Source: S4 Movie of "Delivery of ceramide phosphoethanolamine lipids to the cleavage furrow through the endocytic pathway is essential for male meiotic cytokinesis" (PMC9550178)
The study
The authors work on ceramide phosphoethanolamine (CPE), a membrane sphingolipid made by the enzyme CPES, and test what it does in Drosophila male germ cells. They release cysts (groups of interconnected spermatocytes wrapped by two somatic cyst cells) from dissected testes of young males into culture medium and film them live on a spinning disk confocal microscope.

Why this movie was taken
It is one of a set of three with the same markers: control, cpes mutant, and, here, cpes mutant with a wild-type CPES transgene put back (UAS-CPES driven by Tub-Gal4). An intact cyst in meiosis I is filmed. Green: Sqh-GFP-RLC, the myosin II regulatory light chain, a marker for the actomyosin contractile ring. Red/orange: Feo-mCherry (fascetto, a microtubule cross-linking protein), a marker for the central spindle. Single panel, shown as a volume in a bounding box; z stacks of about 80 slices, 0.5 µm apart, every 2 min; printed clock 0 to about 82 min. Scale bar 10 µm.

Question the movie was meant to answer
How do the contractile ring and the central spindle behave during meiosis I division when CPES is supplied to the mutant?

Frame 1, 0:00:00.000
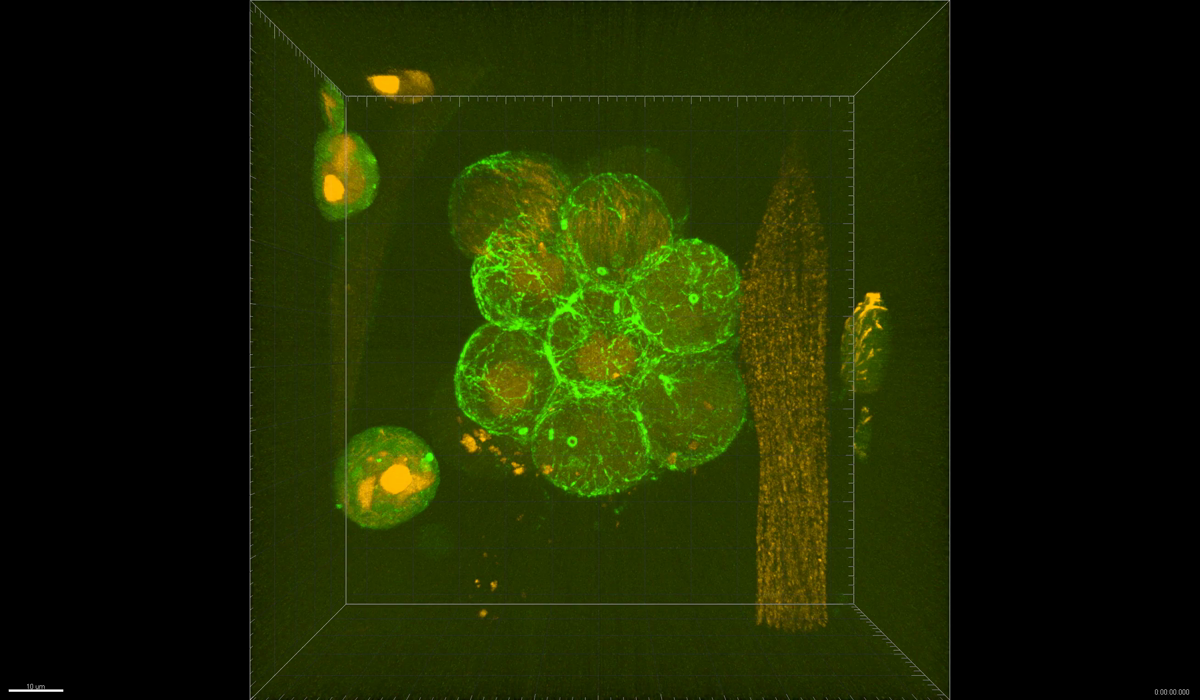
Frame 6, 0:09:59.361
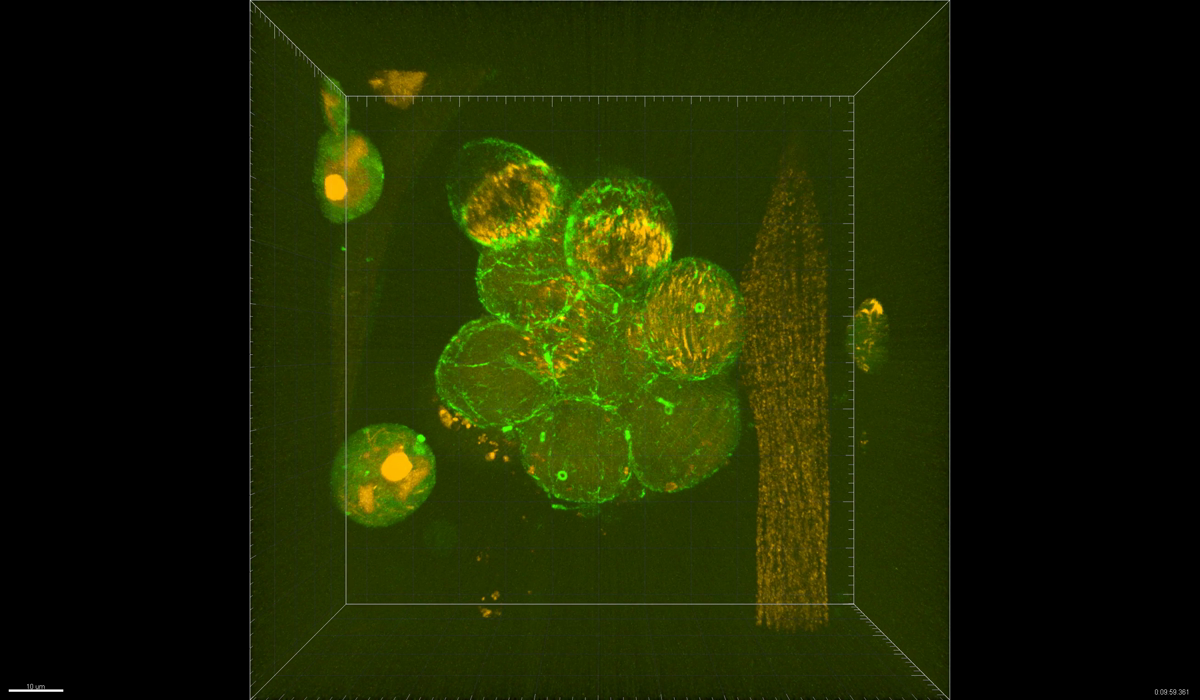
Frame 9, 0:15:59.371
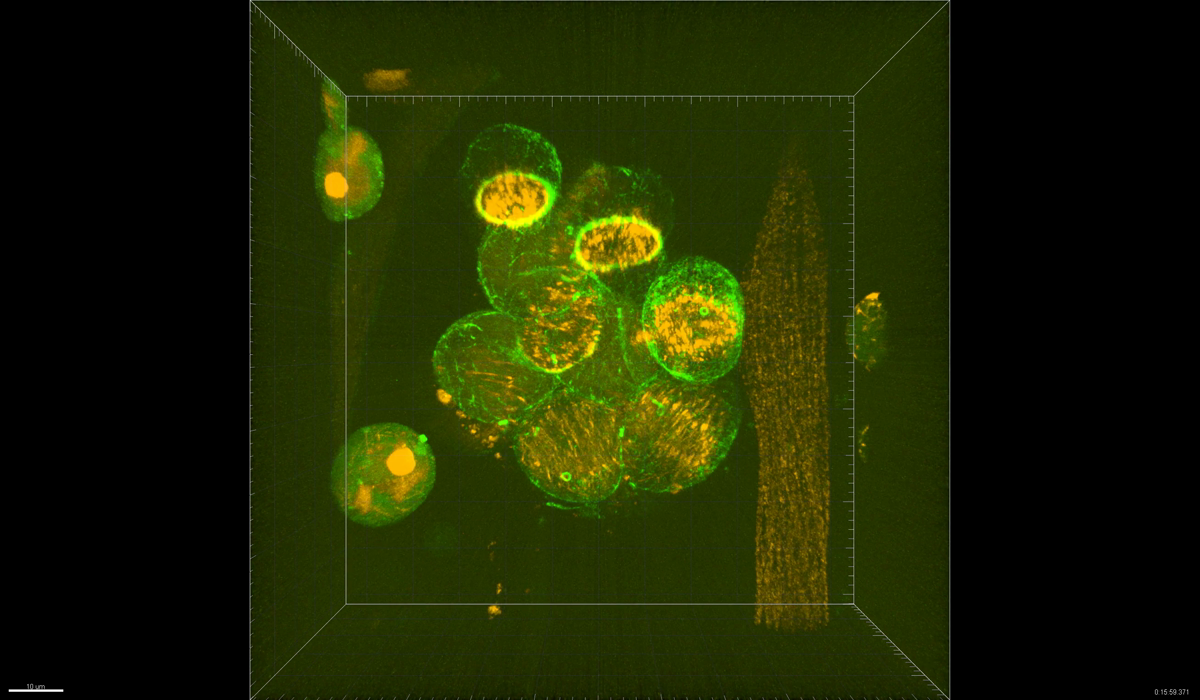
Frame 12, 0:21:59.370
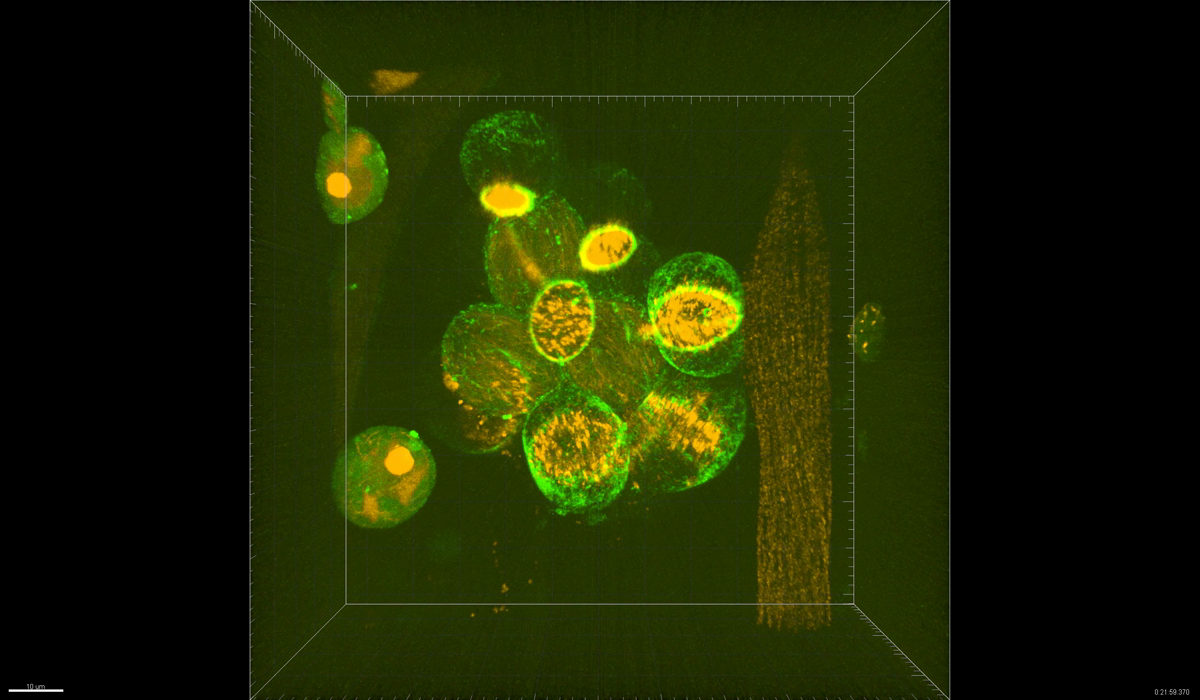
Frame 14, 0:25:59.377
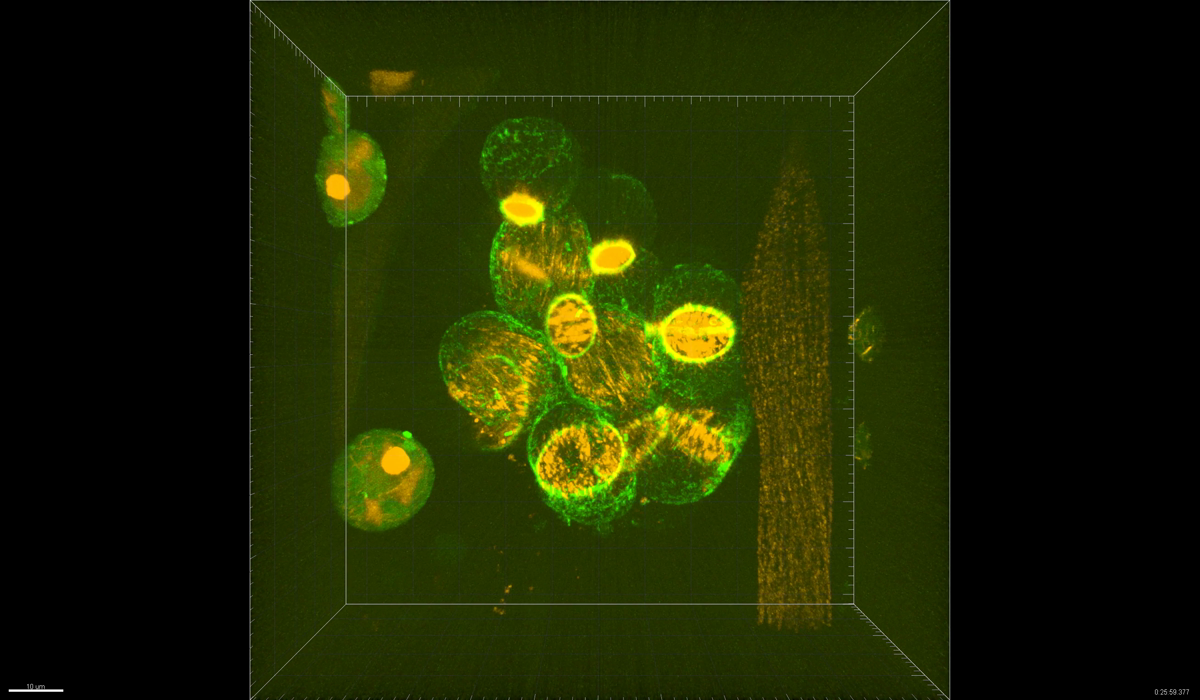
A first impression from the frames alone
Asynchrony falls into small cohorts that keep their offset, not into a smooth wave. The two leaders form rings within about 2 min of each other (12-14 min). The three cells that held Feo clouds at 0 min lose them within about 4 min of each other, build rings together (34-36 min) and clear Feo together (about 76-78 min). The cell between the leaders touches both but divides about 20 min later, so distance from the leaders does not set the timing. Sisters in a cyst are usually described as near-synchronous. Cohorts suggest that subgroups share cell cycle state, perhaps through the branching of old ring canals (inference). The companion comparison in my notes has the mutant equally spread and the control tighter, so the transgene may not restore this feature, or background and culture may cause it.

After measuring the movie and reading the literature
Staggered sister divisions, but cohorts not proven
In this one rescued fly cyst, 13 visible sister cells divide over about half an hour and largely keep their order; three late cells move together, but the timings as a whole cannot be told from random spread.

The test that would decide the cohort idea, timing against distance along the ring-canal tree, could not be run: canals are visible but cannot be assigned to cell pairs in a projection. What follows is limited to 13 of 16 divisions in one cyst.

The sixteen spermatocytes of a fly cyst are joined by ring canals and are usually said to divide together. Here the first two close their myosin rings at about 12 min and the last three at 34-36 min. Feo leaves the first midzones at about 44-46 min and the last at 72-74 min. Frames are not repeated or spliced. In the 9 cells scorable for both events, ring closure predicts Feo loss (r = 0.98), but the offset is not constant: the interval runs from 31 to 39 min, longer in the late trio than in the leaders.

The leader pair and late trio are therefore real. Division into cohorts is not shown. Middle cells fill the range, the named middle groups are not simultaneous, and the largest gap (8 of 30 min) is what random times give (p about 0.4). That test has low power and no positive control, so cohorts are unproven rather than excluded. Neighbours are not more alike than chance in S4 (p = 0.32). The same test is positive in the S2 control (p = 0.0025), where division sweeps across as a gradient, and borderline in S7 (p = 0.05) and S5 (p = 0.08), so some local similarity of timing may exist in other cysts.

The trio's lateness has a plain reading. Feo is nuclear in interphase and cytosolic from prophase (Methods), so cells with a Feo cloud at time zero were the least advanced. Only their tightness is informative.

Stagger appears in all six movies. Feo loss spans 10 min in S2 control, 16 in S5 control and 14 in S7 rescue, against 30 here. This cyst is thus the outlier of four. S7 resembling control speaks against a failed rescue of synchrony, but with different markers and single cysts; the mutant was scored by eye only.

My explanation, about 65% likely, is ordinary near-synchrony, unusually wide here: cells enter at different times and then take similar times. Why this cyst is widest is untested. Canal-branch sharing stays possible at about 10%.

The paper does not report stagger; Fig 4 aligns furrows to onset. The nearest work opened, PMC5957430, describes 'almost synchronous' cysts. What is left as new is a modest measurement of that imperfection.

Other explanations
1. Canal-branch cohorts (the reader's reading). The deciding test, timing against number of canals between cells, could not be run: the canal tree cannot be traced in a projection. For: 3 of 13 late cells and 2 leaders move together; borderline neighbour similarity in S5 and S7. Against: gaps no larger than chance and neighbours no more alike than chance in S4. About 12%, not refuted.
2. Spatial wave or local gradient: supported in 1 of 4 timed cysts (S2, p = 0.0095); S4 p = 0.17, S7 p = 0.20, S5 p = 0.65. Depth is missing, so not excluded. About 12% for S4.
3. Transgene fails to restore synchrony: S7 rescue (14 min) resembles S5 control (16 min), against; S4 itself (30 min) is for. One usable cyst per genotype and marker, and no Feo-loss measure in the mutant. About 5%.
4. Culture or imaging stress widening the stagger: untestable here; compatible with the best explanation.
5. Artefact of projection, splicing or saturation: no repeated frames; timing errors of 1-2 frames cannot make 30 min. Under 5%.

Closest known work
PMC5957430 (opened by passages), nearest: live intact cysts, up to 16 spermatocytes progressing 'almost synchronously' through meiosis I and II (its S1 movie). Same: system, culture type, imperfect synchrony implied. Different: no cell-by-cell stagger in the passages read, no CPES. PMC8870657 (opened by passages): review; cysts divide 'in synchrony', ring canals suggested to promote synchronisation. Different: no spread or cohorts in those passages. PMC6070716 (abstract only): somatic ERK and synchrony of spermatogonial mitoses, another stage. PMC3813724 (abstract only): mitotic waves in the syncytial embryo, an analogy. Left as new: only numbers for the within-cyst spread (10-30 min in 4 cysts) and preserved order in 9 cells of one cyst.

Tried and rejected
Ring canal tracing at frames 4 and 10: canals visible but not assignable to cell pairs. Blob tracking agrees with seeded tracks within about 1-2 frames for most spindles it held; it lost the left cell (jumped to debris), never held the two leaders or the cell behind the between-leaders cell as long tracks, and failed in S10. The gradient and neighbour tests detect a pattern in S2, so their null in S4 carries some weight; the Mantel test (p = 0.09 to 0.17 over three frames) and the gap test have no such positive control. Tightness of the trio alone was not tested because it was picked after seeing it. No correction for multiple tests.

